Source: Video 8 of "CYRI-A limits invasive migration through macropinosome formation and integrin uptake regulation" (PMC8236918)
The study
The authors use live imaging of cultured mammalian cells to ask where CYRI-A, a paralogue of the RAC1-binding protein CYRI-B, is found and whether it has a role in macropinocytosis (bulk uptake of fluid).

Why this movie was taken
PI3K makes the membrane lipid PIP3, which is important in macropinocytosis. Four titled Airyscan clips play in sequence. Clips 1 and 2: HEK293T cells with P16-mCherry-CYRI-A (cyan) and a PIP3 reporter (magenta), GFP-PH-Grp1 in clip 1 and GFP-PH-Btk in clip 2; 9 s per frame. Clip 1 has three panels (cyan, magenta, merge), scale bar 3 µm; clip 2 layout not checked. Clips 3 and 4: two examples of COS-7 cells with tagged CYRI-A (cyan; labelled mCherry in the movie, GFP in the matching figure), before and after 20 µM LY294002, a PI3K inhibitor; 30 s per frame. The methods give 20 frames before and 20 after addition. Clip 4 is one panel, scale bar 10 µm. Arrowheads mark vesicles chosen by the authors.

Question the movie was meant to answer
How do the CYRI-A and PIP3 reporter signals compare in place and time, and how does the CYRI-A signal compare before and after the inhibitor?

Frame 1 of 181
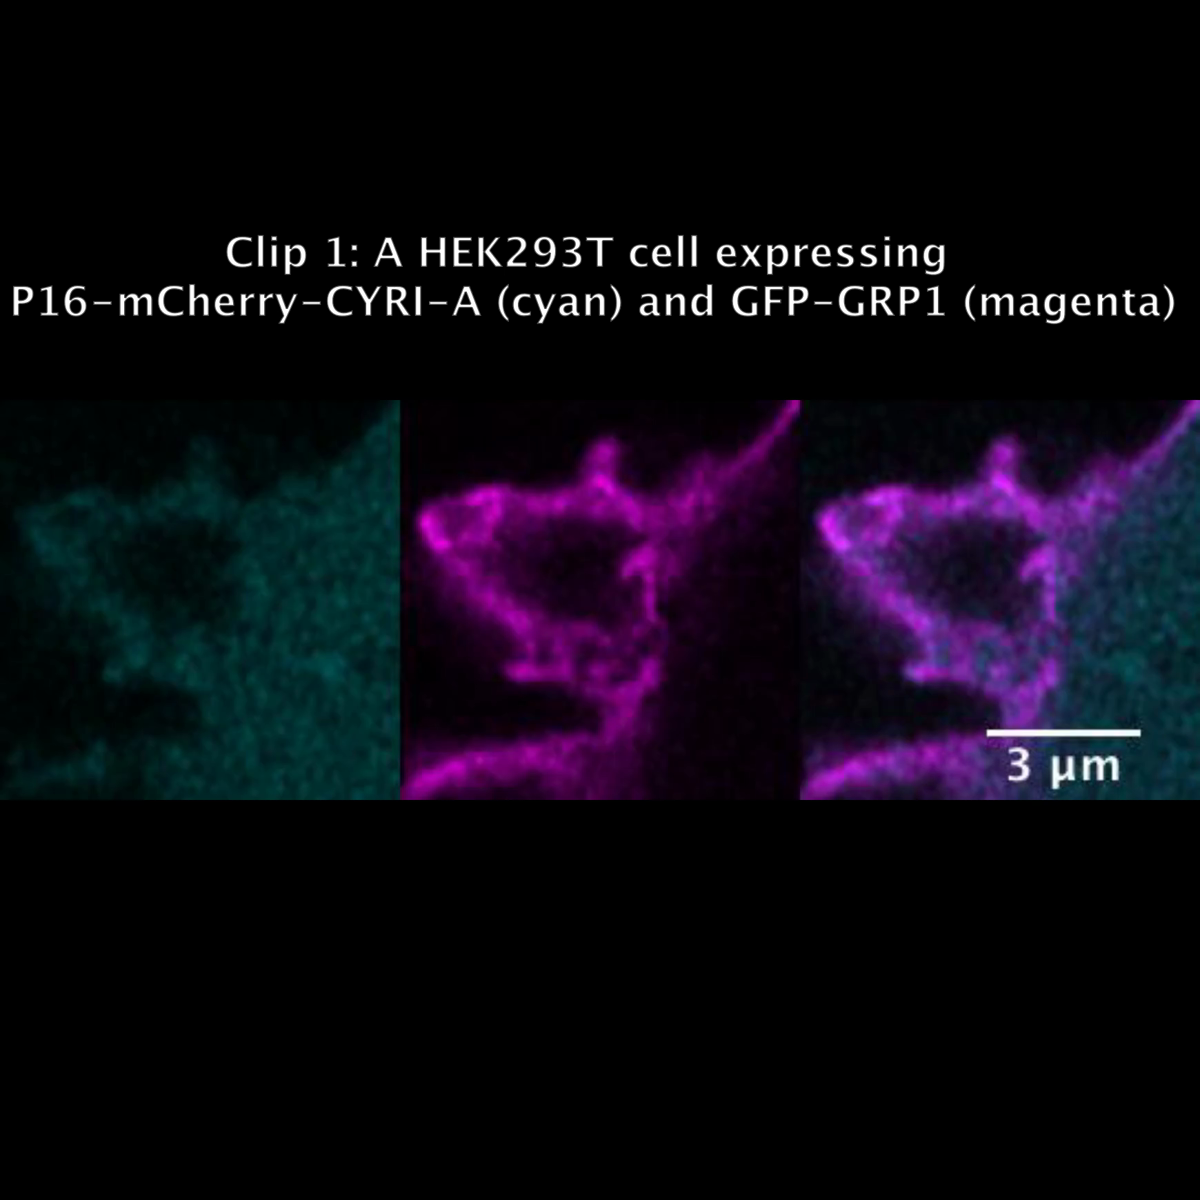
This HEK293T cell appears to be wrapping fluid in a macropinocytic cup: thin, ruffled folds of plasma membrane surround a dark space roughly 2.5 µm across, attached to the cell body. In macropinocytosis generally, active RAC1 drives the Scar/WAVE complex and Arp2/3 to build branched actin that raises such folds, while PI3K makes PIP3 in the cup membrane. The cup must then close, detach and lose its actin. CYRI proteins bind active RAC1 and oppose its signal to Scar/WAVE, so CYRI-A could help end the protrusive phase. The experiment asks whether CYRI-A arrives with, before or after PIP3, and later whether its localisation depends on PI3K.

At this moment PIP3 is already present on the membrane around the space, since PH-Grp1 sharply outlines the folds, strongest at the outer tip, and also marks neighbouring plasma membrane, with little signal in the cytoplasm. CYRI-A is still mostly diffuse: it fills the cell body, is fainter in the thin folds and shows no distinct rim around the space. PIP3 alone therefore doesn't coincide with obvious CYRI-A enrichment here. A single optical section can't show whether the cup is sealed; it may still be open above or below this plane.

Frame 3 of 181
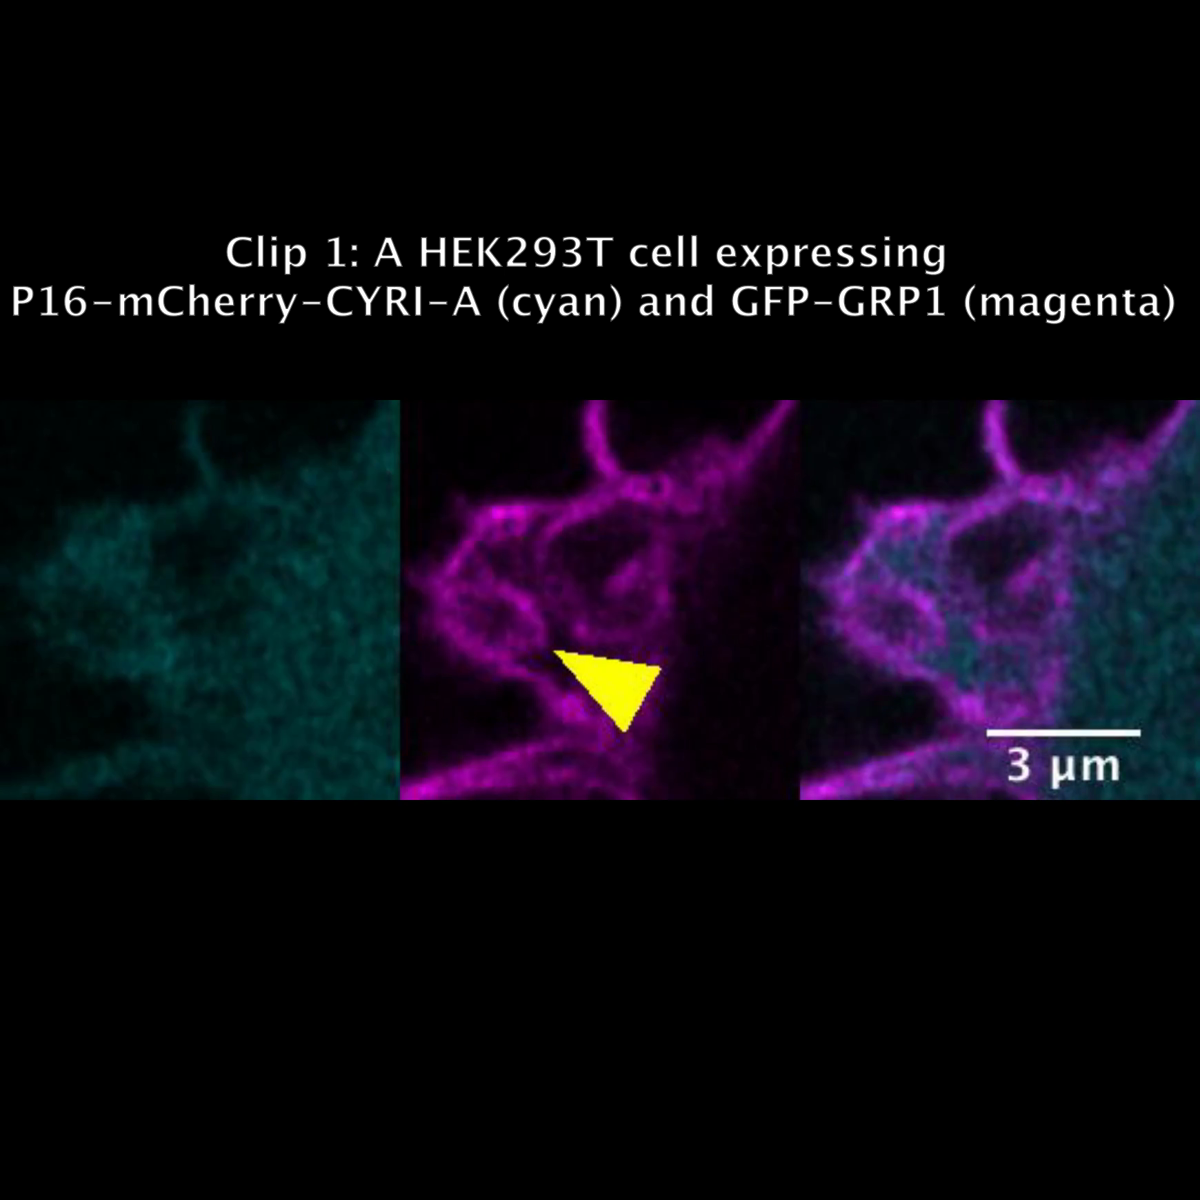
The cell has folded a second pocket of fluid into its outer edge within about 18 s, next to the space described earlier. A new ruffle bulges out beyond the old outer wall, first enclosing a triangular space, which then rounds into the smaller arrowed compartment, roughly 2 µm across. Rounding suggests the pocket is closing or newly sealed, though this single plane can't show which. Ongoing actin-driven protrusion probably supplies these folds; a thin projection, perhaps a ruffle seen edge-on, also lengthens nearby. The first space has narrowed and its walls have become more curved.

PIP3 lines the new pocket as soon as it appears, as expected if it forms from plasma membrane already rich in this lipid. PH-Grp1 remains on its rim, whereas CYRI-A still shows no distinct ring. CYRI-A does fill the wedge between the two spaces, but diffusely, consistent with cytoplasm filling the thickened fold. So far, PIP3 precedes any clear CYRI-A recruitment here.

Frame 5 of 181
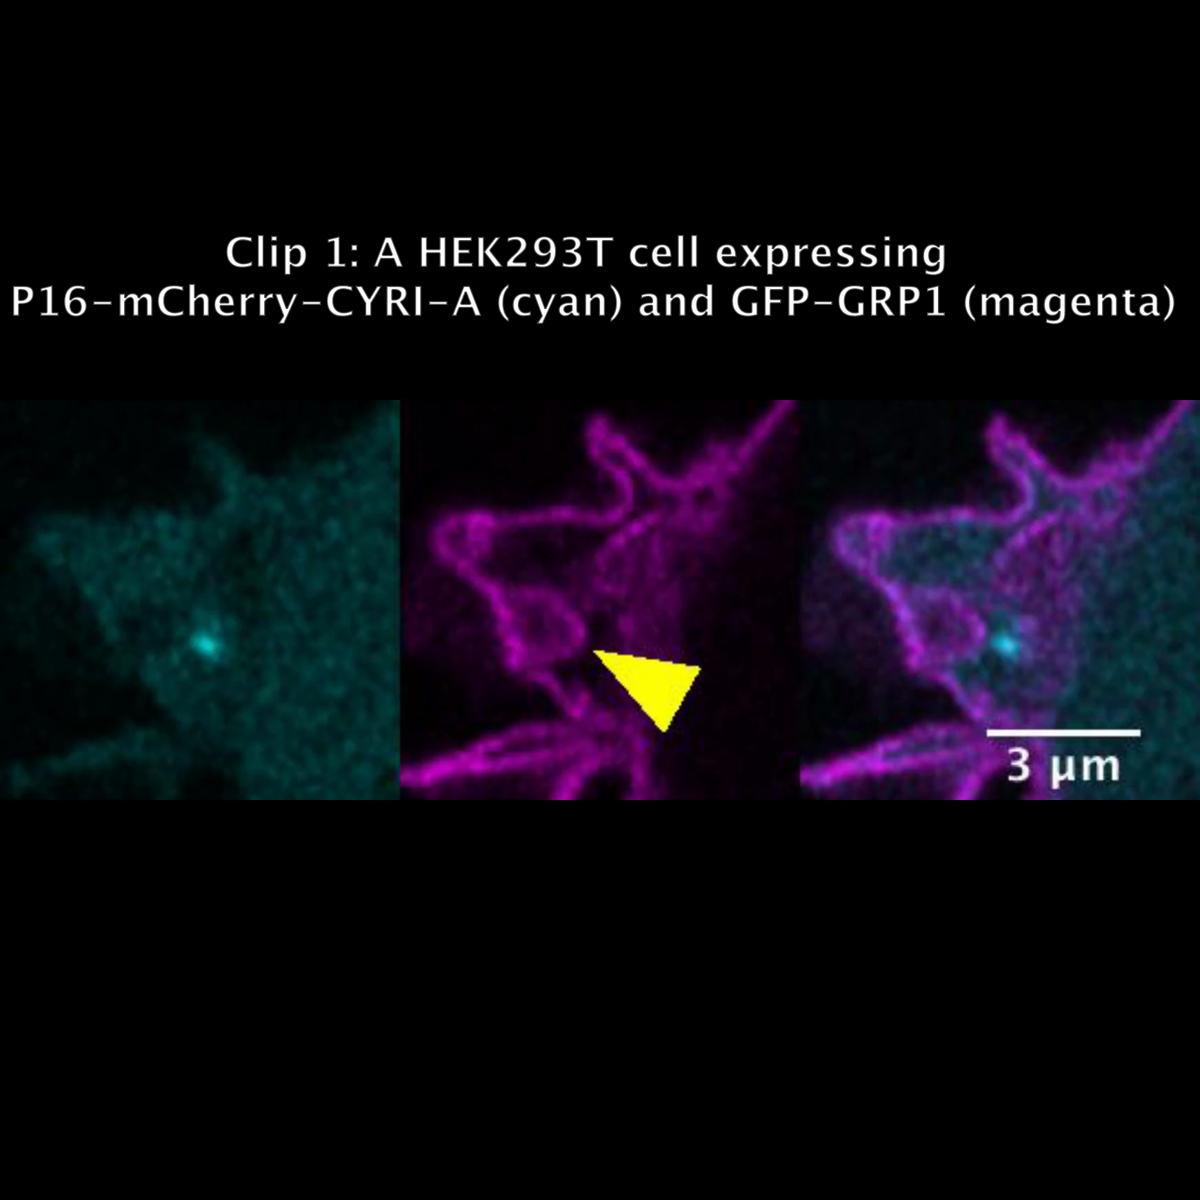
CYRI-A now gathers at a single focus in the cytoplasm just inside the arrowed pocket, faint after about 9 s and much brighter by 18 s. The PH-Grp1 rim is already complete, so PIP3 still comes first, and the focus sits a few tenths of a micrometre off that rim rather than coating it. CYRI-A may be collecting on a small membrane patch or vesicle beside the pocket, perhaps by binding active RAC1 there, though neither is visible. A PIP3 spot lies beside the focus when it first appears, then fades as CYRI-A brightens; it could be a remnant of the first space.

That first space has collapsed or left the plane, since its dark lumen gives way to diffuse CYRI-A and hazy PIP3, so it may not have become a macropinosome. The arrowed pocket shrinks to about 1.5 µm but keeps its PIP3, still against the outer membrane, while the surrounding ruffles flatten and refold.

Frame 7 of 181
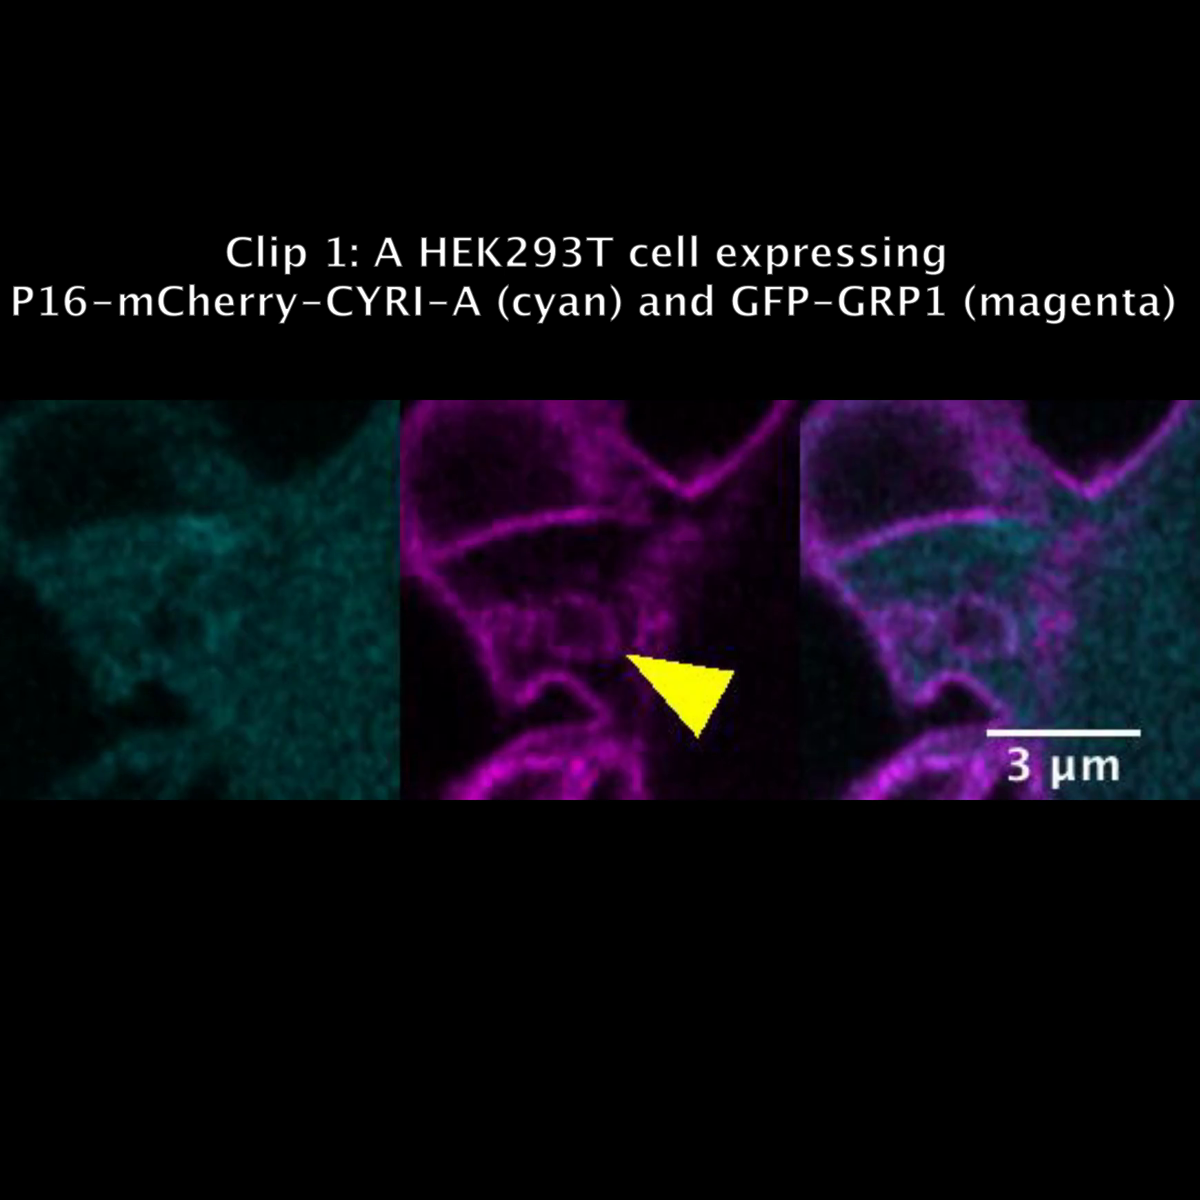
The arrowed pocket now looks like a separate macropinosome. It still shared a wall with the plasma membrane 9 s ago, but now sits more than 1 µm inside, about 1.2 µm wide, with cytoplasmic CYRI-A and patchy PIP3 between them. It moved inward, and the cell edge also shifted outward. Separation in this plane suggests scission, though a connection above or below remains possible.

PH-Grp1 on its rim is now weaker than on the plasma membrane, perhaps because phosphatases have begun to convert PIP3, although a focus shift could contribute. The CYRI-A focus faded within 9 s and is now gone, so it was brief or left the plane. Faint CYRI-A texture surrounds the dark lumen, but not yet as a convincing ring.

Ruffling continues meanwhile: one thin-walled fold ballooned outside the pocket and was gone 9 s later, while a larger PIP3-lined fold now encloses a new space beside it.

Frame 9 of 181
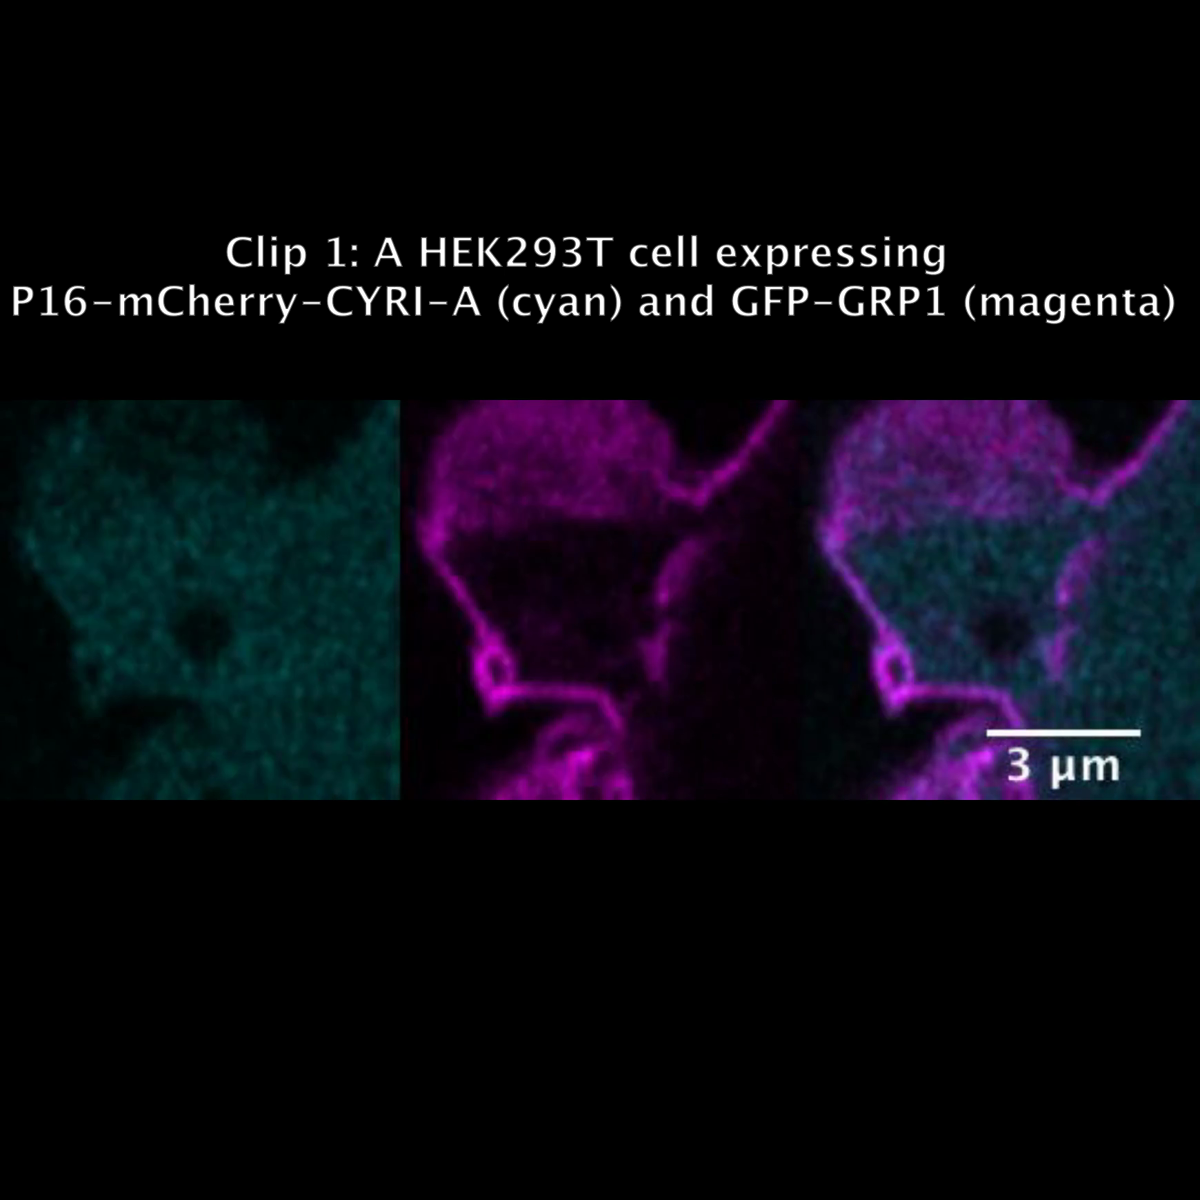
The cell has now cleared PIP3 from the new macropinosome while keeping it on the plasma membrane. PH-Grp1 still traced a faint, rounded rim 9 s ago, but now it is barely detectable, although the 1.1 µm lumen stays sharp as a hole in cytoplasmic CYRI-A. The persisting lumen and bright cell edge argue against the focus shift raised earlier. Conversion by phosphatases, with little new PI3K input after sealing, is the likely cause; in other cells, SHIP and PTEN enzymes do this. The abrupt loss also supports scission, since an open neck could let plasma-membrane PIP3 resupply the vesicle.

CYRI-A still forms no clear ring, so PIP3 has come and gone before any obvious CYRI-A coat.

Nearby, the cell has formed a much smaller, strongly PIP3-lined loop at its outer edge. The large new space has filled with diffuse PIP3 and CYRI-A, probably because its fold flattened and its membrane is now seen face-on.

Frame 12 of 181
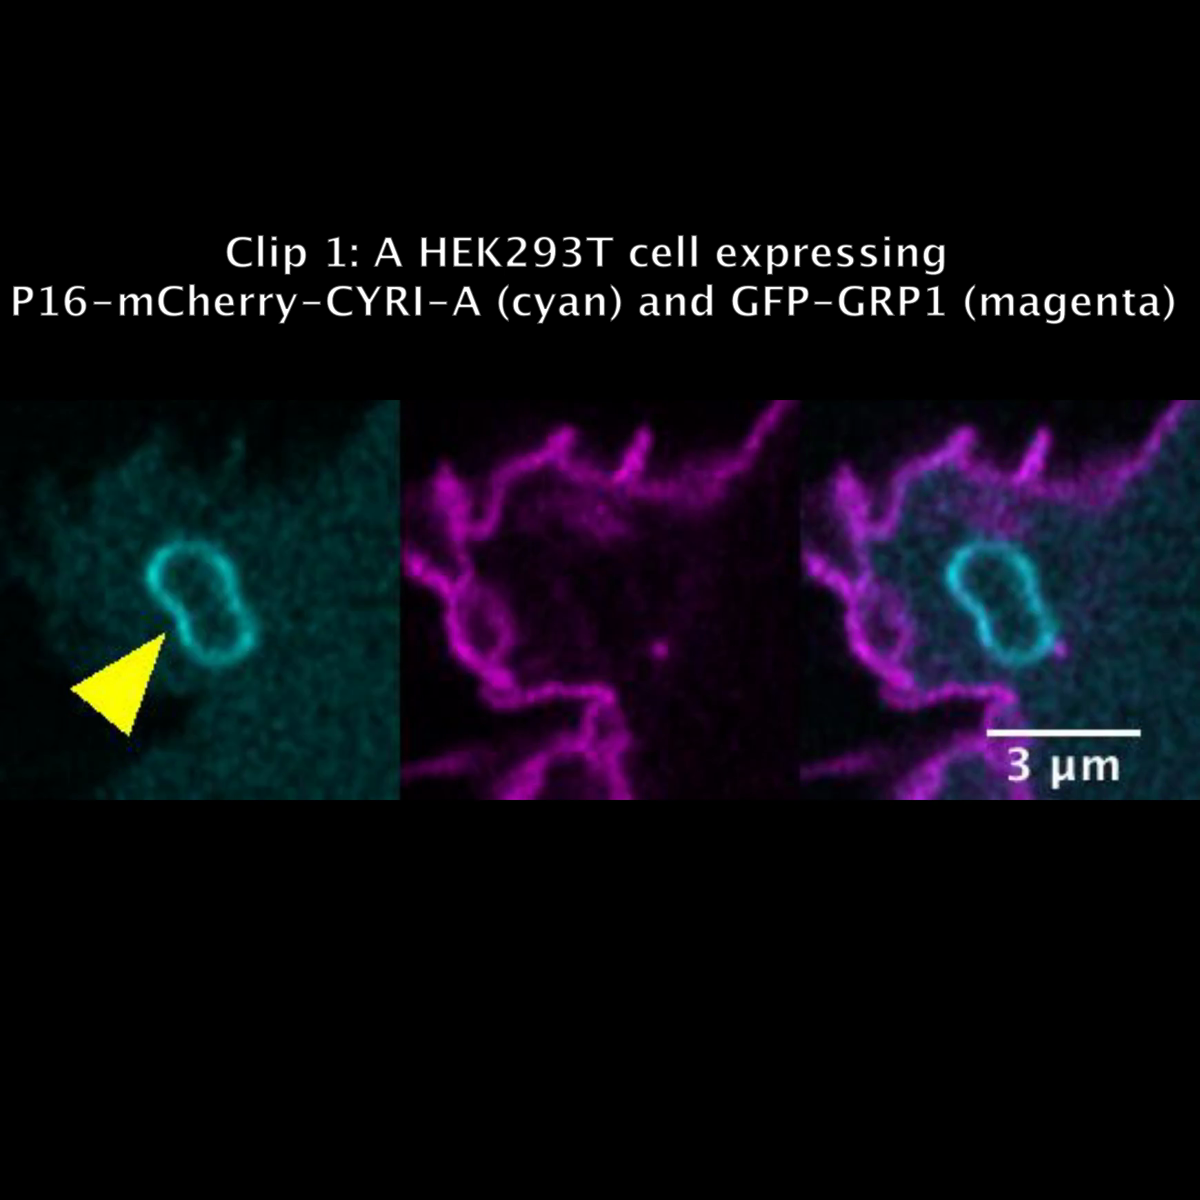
The cell abruptly coats its internal macropinosome with CYRI-A after clearing PIP3. Eighteen seconds after PH-Grp1 was lost, a complete CYRI-A ring appears within 9 s around the site of the bare lumen, then brightens. This is the first clear ring and supports the sequence PIP3 first, CYRI-A second. CYRI-A may bind residual active RAC1 there, damping Scar/WAVE signalling as actin is removed. Earlier PI3K activity could still be needed.

The ring is larger than the old lumen and now peanut-shaped, about 2.6 µm long, suggesting fusion with another vesicle. Deformation or an already coated vesicle entering the plane remains possible.

The ring carries no PIP3 rim, only a PH-Grp1 spot touching one end, perhaps a remnant of the fading internal strip nearby. Conversely, a new PIP3-lined pocket at the cell edge has no CYRI-A ring, so the two signals mark different stages in the same cell.

